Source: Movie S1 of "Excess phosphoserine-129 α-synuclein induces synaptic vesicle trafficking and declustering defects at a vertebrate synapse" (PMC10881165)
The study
The authors inject recombinant human α-synuclein, either wild-type or phosphorylated at serine 129 (pS129), into giant reticulospinal axons in spinal cords dissected from late-stage larval lampreys, and test what an excess of it does to synaptic vesicles.

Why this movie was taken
It is the pS129 condition of the live-imaging experiment. Recycling vesicles were first loaded with the lipophilic dye FM 1-43 by stimulating the axon at 5 Hz (2000 stimuli); external dye was then cleared with Advasep-7 and pS129 α-synuclein injected (about 10–20 µM). The axon was then stimulated at 20 Hz (4000 stimuli) and imaged by lattice light sheet microscopy (z-stacks of 10 planes, 5 µm deep). Single panel showing FM 1-43; contrast appears inverted, so dark means dye. The printed clock runs from 0.0 to 678.3 s over 400 frames, about 1.7 s apart; when stimulation starts and stops in the movie is not stated. Scale bar 10 µm.

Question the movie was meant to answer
How does FM 1-43 labelling in the axon behave over time, in intensity and position, when excess pS129 α-synuclein is present?

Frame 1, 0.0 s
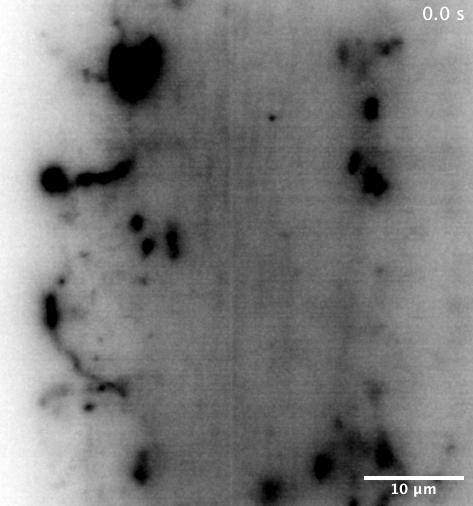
A lamprey giant reticulospinal axon is a wide, unbranched command fibre that makes en passant synapses onto spinal neurons along its surface. Each synapse holds a cluster of vesicles at an active zone, facing a core of axoplasm rich in cytoskeleton. Action potentials admit calcium, vesicles fuse, and endocytosis retrieves their membrane, which normally rejoins the same cluster. FM 1-43 trapped during the 5 Hz loading therefore marks recycled vesicle membrane. At 20 Hz, fusion should release that dye and fade the clusters, whereas vesicles that fail to fuse should keep it, and vesicles that come loose should carry it away. α-Synuclein binds vesicle membranes, so an excess of the pS129 form could alter release, clustering or recycling.

The axon now appears loaded, with its dye pool largely confined to synapses: compact, micron-scale FM 1-43 puncta line two margins roughly 20 µm apart, probably the axon's edges, while the axoplasm between has only diffuse signal. One small punctum lies alone in that core, perhaps a stray vesicle packet or endosome. The very large stained body and the beaded, curved processes along one flank probably belong to neighbouring cells or fibres. The injected protein is unlabelled, so its spread cannot be seen.

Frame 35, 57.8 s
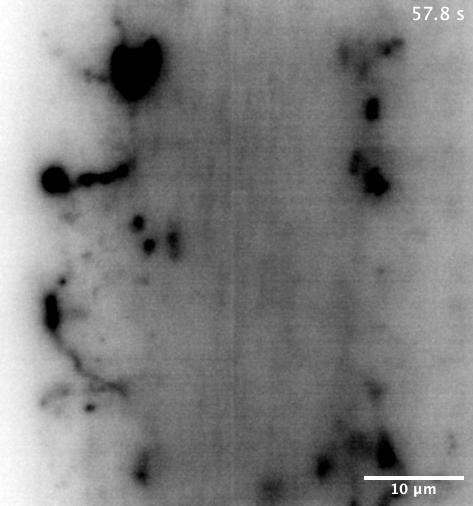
The axon is carrying dye-labelled organelles along its core while its weaker synaptic clusters begin to lose dye. The lone FM 1-43 punctum runs about 35 µm parallel to the two rows of clusters and leaves the imaged stretch at about 53 s. Its one-way run at roughly 0.7 µm/s is too directed for diffusion and fits motor-driven transport on microtubules, so the earlier "stray packet" is better read as a trafficked endosome or vesicle carrier. It is not alone: a fainter punctum runs ahead of it the same way until about 28 s, and another small one, at the margin beside the curved process, moves about 5 µm the opposite way between 22 and 40 s, though it may lie in that neighbouring process. Without knowing which way the cell body lies, kinesin and dynein cannot be told apart.

The elongated cluster loses about a fifth of its visible label and clusters toward the end the carriers head for lose 20 to 35%, in place, while the dense clusters stay saturated. Vesicle fusion could release dye unevenly like this; bleaching probably adds little, because a stained structure just beyond the opposite margin keeps about 94%. No cluster visibly spills into the axoplasm, and none of these carriers is seen leaving a synapse.

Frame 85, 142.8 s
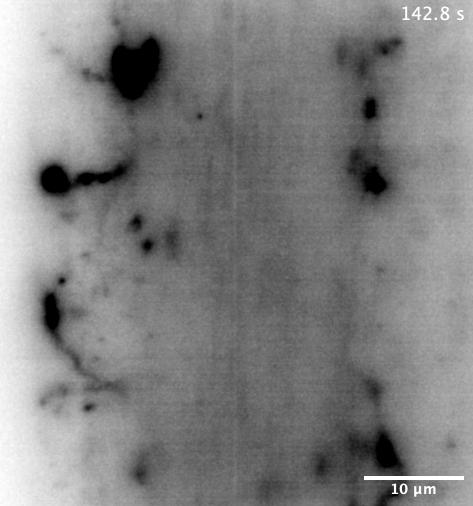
The axon's weaker synaptic clusters keep losing dye in place while more labelled organelles enter its core. The elongated cluster falls to about half its visible label, clusters toward the far end to roughly 40 to 70%, and the lobe beside the dense cluster on the opposite margin to about 60%, while the pair loses less. Vesicle fusion could release FM 1-43 this way, with differences reflecting release rate or dye load. A stained structure just outside the axon keeps about 90%, so bleaching explains only a small part, although the dense clusters are saturated and would hide modest losses. The axoplasm becomes slightly fainter as clusters fade, which gives no support to large-scale vesicle dispersal, although thinly spread vesicles could go undetected.

A second bright organelle enters from the end beside the large stained body at about 80 s, runs about 11 µm at roughly 0.5 µm/s, then stops in the core by 105 s and stays there, probably tethered. A faint punctum had already crossed most of the field at about 0.8 µm/s, between roughly 54 and 102 s. Another enters at 116 s and has covered about 18 µm by 142.8 s. All three head away from the large body, so this is recurring long-range traffic; none visibly starts at a synapse.

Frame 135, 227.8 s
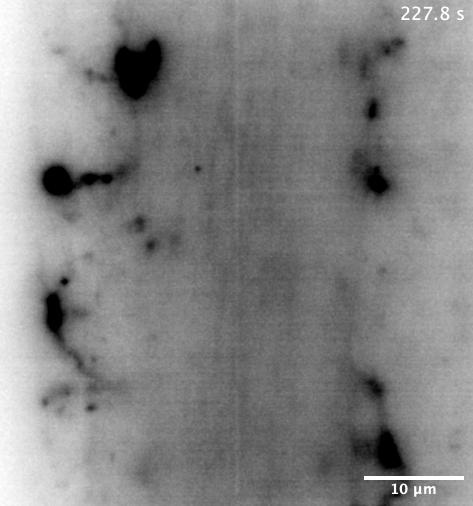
The axon's second labelled organelle moves in stops and starts while another crosses the field without stopping, and the weaker clusters keep emptying in place. The paused organelle slips back about 1.5 µm by 167 s, runs forward about 5 µm by 184 s, stalls for some 35 s, then advances another 1.5 µm by 227.8 s. Backward slips, runs and stalls suggest a motor-driven endosome or vesicle carrier under intermittent tethering or opposing motors. The punctum that entered at 116 s covers its last 29 µm at about 0.6 µm/s and leaves at about 192 s, and a further small one runs in at about 150 s and halts within 7 µm. All were already free in the core when first seen, so none is a vesicle packet caught leaving a synapse.

By 227.8 s the elongated and far-end clusters keep only about 20 to 45% of their initial visible label and the pair just over half, while the dense cores stay saturated but shrink. Continued exocytosis fits. Focus drift contributes: the beaded process outside the axon dims at its axon-facing end as one marginal cluster near the opposite far end becomes clearer. No dispersing cloud of dye appears around the clusters, and the axoplasm still fades slightly.

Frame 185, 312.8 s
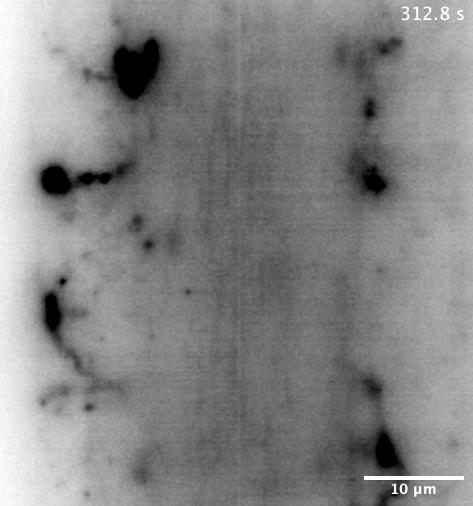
The axon's second labelled organelle switches from tethered to sustained transport, while dye loss from most weak clusters slows sharply. The organelle barely moves until about 257 s, creeps about 1 µm by 270 s, then covers about 10 µm by 303 s, peaking near 0.4 to 0.5 µm/s before slowing. It travels about 12 µm in all, passing the paired clusters without visibly joining them. This run strengthens the case for a motor-driven endosome or vesicle carrier released from a tether. At least two fainter puncta also move away from the large stained body during this interval, one covering about 15 µm between 228 and 255 s, and a faint elongated structure some 3 µm long appears in the marginal axoplasm near that body at about 300 s, perhaps a tubular endosome or a mitochondrion.

The elongated and far-end clusters, which had been fading steadily, flatten from roughly 200 to 260 s, and the pair holds just over half its label. A 20 Hz train of 4000 stimuli lasts 200 s, so this break would fit the end of a train begun near the movie's start, but that timing is a guess. The small compact cluster on the opposite margin keeps paling. The beaded process regains clarity at its axon-facing end, so focus drift explains part of its earlier dimming. No cluster visibly sheds dye into the axoplasm.

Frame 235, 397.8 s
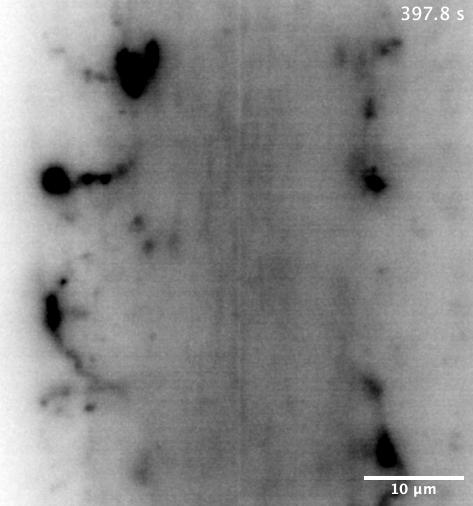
The axon carries its second labelled organelle away in an almost unbroken run, while its synaptic clusters change little. The organelle covers about 19 µm along the axoplasm from 312.8 to 369 s, averaging roughly 0.3 µm/s, and then passes out of the imaged stretch. Its track stays nearly straight and parallel to the axon, so the slowing noted earlier did not become another stall. A motor probably remains engaged with a microtubule, and the organelle keeps its dye as a compact packet rather than fusing or dispersing on the way. Near the large stained body, the faint elongated structure in the marginal axoplasm slides toward the body, back by about 3 µm and toward it again, a back-and-forth motion that suggests opposing motors or elastic tethering. A very faint punctum also runs about 27 µm away from the body between roughly 355 and 387 s.

The compact cluster opposite the paired clusters falls from about 74 to 64% of its initial label, and the pair becomes slightly fainter. The beaded process and the stained structure beyond the opposite margin stay about as sharp and strong as before, so slow release or movement of vesicles is more likely here than focus drift or bleaching. The dense clusters retain their FM 1-43, though saturation could hide modest loss. No dye visibly spreads from a synapse, and the axoplasmic signal is flat.

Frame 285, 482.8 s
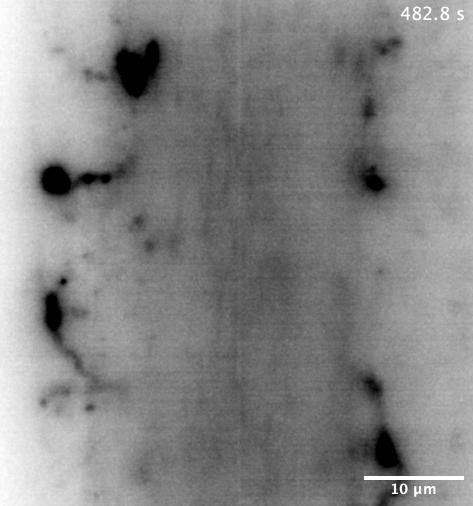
The axon's core begins to gain diffuse signal while its dye-loaded synapses approach a plateau. From about 410 s the axoplasm between the two margins darkens evenly, reversing its earlier slow decline, while the tissue just outside the axon keeps getting fainter. A rise confined to the axon cannot be a change of display scale alone. It could be FM 1-43-bearing membrane spreading through the axoplasm, but swelling organelles, a change in axon shape or a deeper focal plane could also raise it, and no cluster is seen to shed a cloud.

The dense clusters keep their position and label. The paired clusters fall from about half to just over a third of their initial signal, but the beaded process dims at its axon-facing tip while the clearer marginal cluster near the opposite far end sharpens, so focus drift accounts for part of this.

Timing matters, because 4000 stimuli at 20 Hz last only 200 s. If the train began near the start of the movie, it has ended, and the plateau would reflect little evoked fusion. Otherwise, retained dye could mean impaired release; the movie alone cannot decide.

A new faint carrier crosses more than half of the field near the opposite margin, covering about 28 µm between 432 and 460 s. At about 1 µm/s it is faster than the bright organelles seen earlier, and it too heads away from the large stained body.

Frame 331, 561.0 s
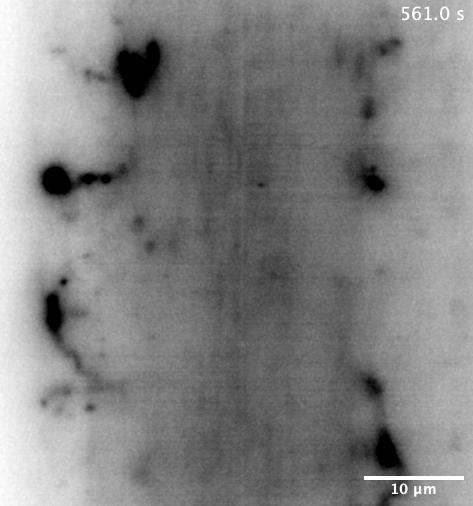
The axon sends a burst of labelled organelles along its core while the clusters hold their plateau and the axoplasm keeps darkening. Three puncta enter from the end beside the very large stained body within about 30 s. The first, at about 500 s, travels on the side of the paired clusters and covers about 23 µm by 548 s. The second, at about 513 s, runs some 27 µm at about 1 µm/s, then halts mid-field by 544 s. The third and brightest enters by 527 s and covers about 18 µm by 561.0 s at roughly 0.5 µm/s, slowing briefly twice. Straight tracks and speeds of 0.5 to 1 µm/s fit microtubule motors. In cultured rodent neurons, single recycling vesicles instead move in roughly 1 µm actin-driven bouts [PMC7578807], so these look more like endosomes or larger vesicle packets. All three come from outside the imaged stretch, so their source synapses are not seen.

The dense clusters and the faint pair keep their place and most of their remaining dye. The beaded process stays soft at its axon-facing tip. The diffuse signal in the core rises further, by about 9% over its level at 398 s, and only within the axon, so gradual spread of labelled membrane cannot be excluded even though no cluster visibly loosens.

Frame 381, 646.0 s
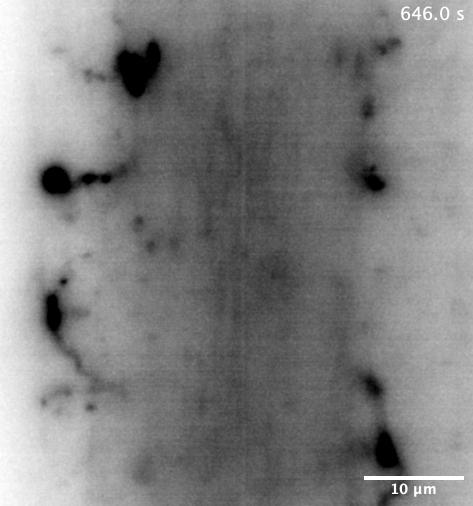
The axon moves labelled organelles in both directions along its core. The bright punctum advances about 29 µm from 561.0 to 639 s, slowing to roughly 0.3 µm/s with a near-halt around 595 s, then speeding up to about 0.5 µm/s before it leaves the field. The fainter one on the side of the paired clusters creeps until about 583 s, then runs about 17 µm by 617 s and parks near the far end. Another faint punctum crosses at about 0.9 µm/s from 573 s. Against this flow, a faint punctum enters from the far end at about 558 s and travels some 17 µm toward the large stained body by 597 s, at about 0.4 µm/s, before it stalls. Two-way movement implies either motors of opposite polarity or microtubules of mixed orientation. The slow phases probably reflect load, crowding or tethering. No organelle visibly joins a synapse or spreads its dye.

The dense clusters and the faint pair hold their place and nearly all their remaining label, and the compact cluster on the opposite margin pales a little more, to about half its initial label. The axoplasm continues to darken between the margins, to roughly 14% above its level at 398 s. The synaptic plateau therefore persists while diffuse signal builds inside the axon, a pattern that would fit slow spread of labelled membrane but does not prove it.

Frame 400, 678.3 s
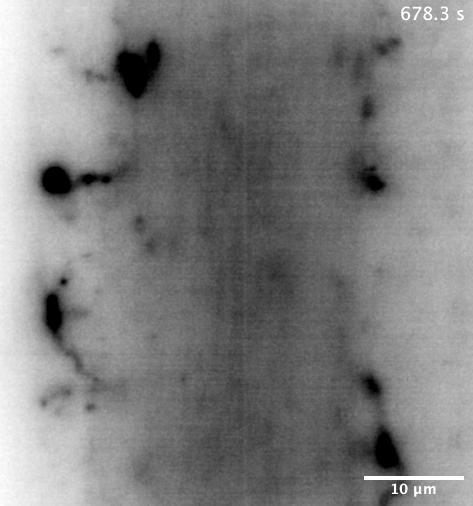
The axon is moving two faint labelled organelles in opposite directions while its remaining synaptic clusters hold steady. One, probably the organelle that parked near the far end at 617 s, stays there until about 665 s, then runs back about 7 µm toward the large stained body by 678.3 s, at roughly 0.6 to 0.8 µm/s. A reversal at that speed suggests that one carrier can engage motors of both polarities. The other leaves a resting place beside the large body at about 652 s and travels about 15 µm away from it, at about 0.6 µm/s. The dense clusters keep their position and label, and the axoplasm is still slowly darkening.

Over the whole movie, the axon loses most dye from its weak synapses in the first four minutes, keeps it in the dense ones, repeatedly moves compact labelled packets, and from about 410 s gains diffuse signal in its core. Earlier notes separated transport from dispersal too sharply: these packets probably contain membrane internalized at synapses during loading, so vesicles could leave clusters this way without forming a visible cloud. No packet is seen detaching from a synapse, and linking this traffic to pS129 α-synuclein needs the controls.

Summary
The axon loaded FM 1-43 into membrane recycled at its en passant synapses, so dye leaves a cluster when vesicles fuse or move away. At 0.0 s, the label sits mainly in compact clusters along both margins, plus punctate carriers in the core. Weak clusters fade in place: the elongated one keeps about half its visible label at 143 s and under a third at 228 s, and the far-end clusters behave similarly. Most weak clusters then flatten, with the break between about 195 and 260 s; the pair and the compact cluster on the opposite margin fade more slowly for longer. The dense clusters stay saturated to the end.

Meanwhile, the axon carries labelled organelles along its core throughout. Three bright ones (about 0 to 53, 80 to 369 and 527 to 639 s) and at least six fainter ones travel at about 0.3 to 1 µm/s, with stops and restarts. Most move away from the large stained body, but one enters from the far end at about 558 s and another reverses at about 665 s. From about 410 s the axoplasm also darkens evenly between the margins, by roughly 15% at 678.3 s, while tissue outside keeps fading.

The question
This movie largely answers the question descriptively. Intensity falls unevenly: weak clusters lose 50 to 80% in place (0.0 versus 227.8 and 397.8 s), while dense clusters persist to 678.3 s. A stained structure beside the axon loses only about 15%, so bleaching is a minor cause. In position, most label stays at the margins, but dye-bearing packets repeatedly cross the axoplasm and diffuse core signal later rises, so some labelled membrane is mobile away from synapses. In the paper's movie of an axon without pS129, 365 s long and sampled every 5 s, clusters also fade, but no comparable travelling puncta are found and the core only fades. That contrast fits pS129-induced declustering or altered trafficking, and a later paper citing this study describes pronounced vesicle declustering and reclustering defects [PMC11157340]. It remains one axon against one, no packet is seen leaving a cluster, and a wild-type-protein movie is missing. Stimulation times are not given, so the early fade cannot be tied firmly to evoked fusion.

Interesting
1. The carriers run for tens of micrometres, mostly one way, and one appears to reverse. In cultured rodent neurons, recycling vesicles move in unbiased actin-driven bouts of about 1 µm, whereas microtubule-dependent packets move far and mainly in one direction [PMC7578807]. These may therefore be endosomes or packets on microtubules rather than single vesicles. Confidence is high for the movement, moderate for microtubules, low for identity. Depolymerizing microtubules or actin, and correlative electron microscopy, would test it.

2. The core darkens only after about 410 s, when most weak clusters have already stopped fading. It could be slow spread of labelled membrane, swelling of mitochondria, which pS129 causes in these axons during stimulation [PMC11157340], or a change in axon shape, since the two rows of clusters draw about 0.7 µm closer. It does not follow the focus excursions that blur the beaded process. Confidence is high for the rise, low for its cause. A longer uninjected recording and electron microscopy at matched times would help.

3. One marginal cluster near the far end, faint at 0.0 s, becomes compact and dark by 483 to 678.3 s while others fade. It might capture vesicles shed elsewhere, but its fluctuations mirror, in reverse, those of the beaded process outside the axon, so focus drift is the likelier explanation. Confidence is moderate. Full-volume imaging or photoactivating vesicles at one synapse would show whether a neighbour gains them.

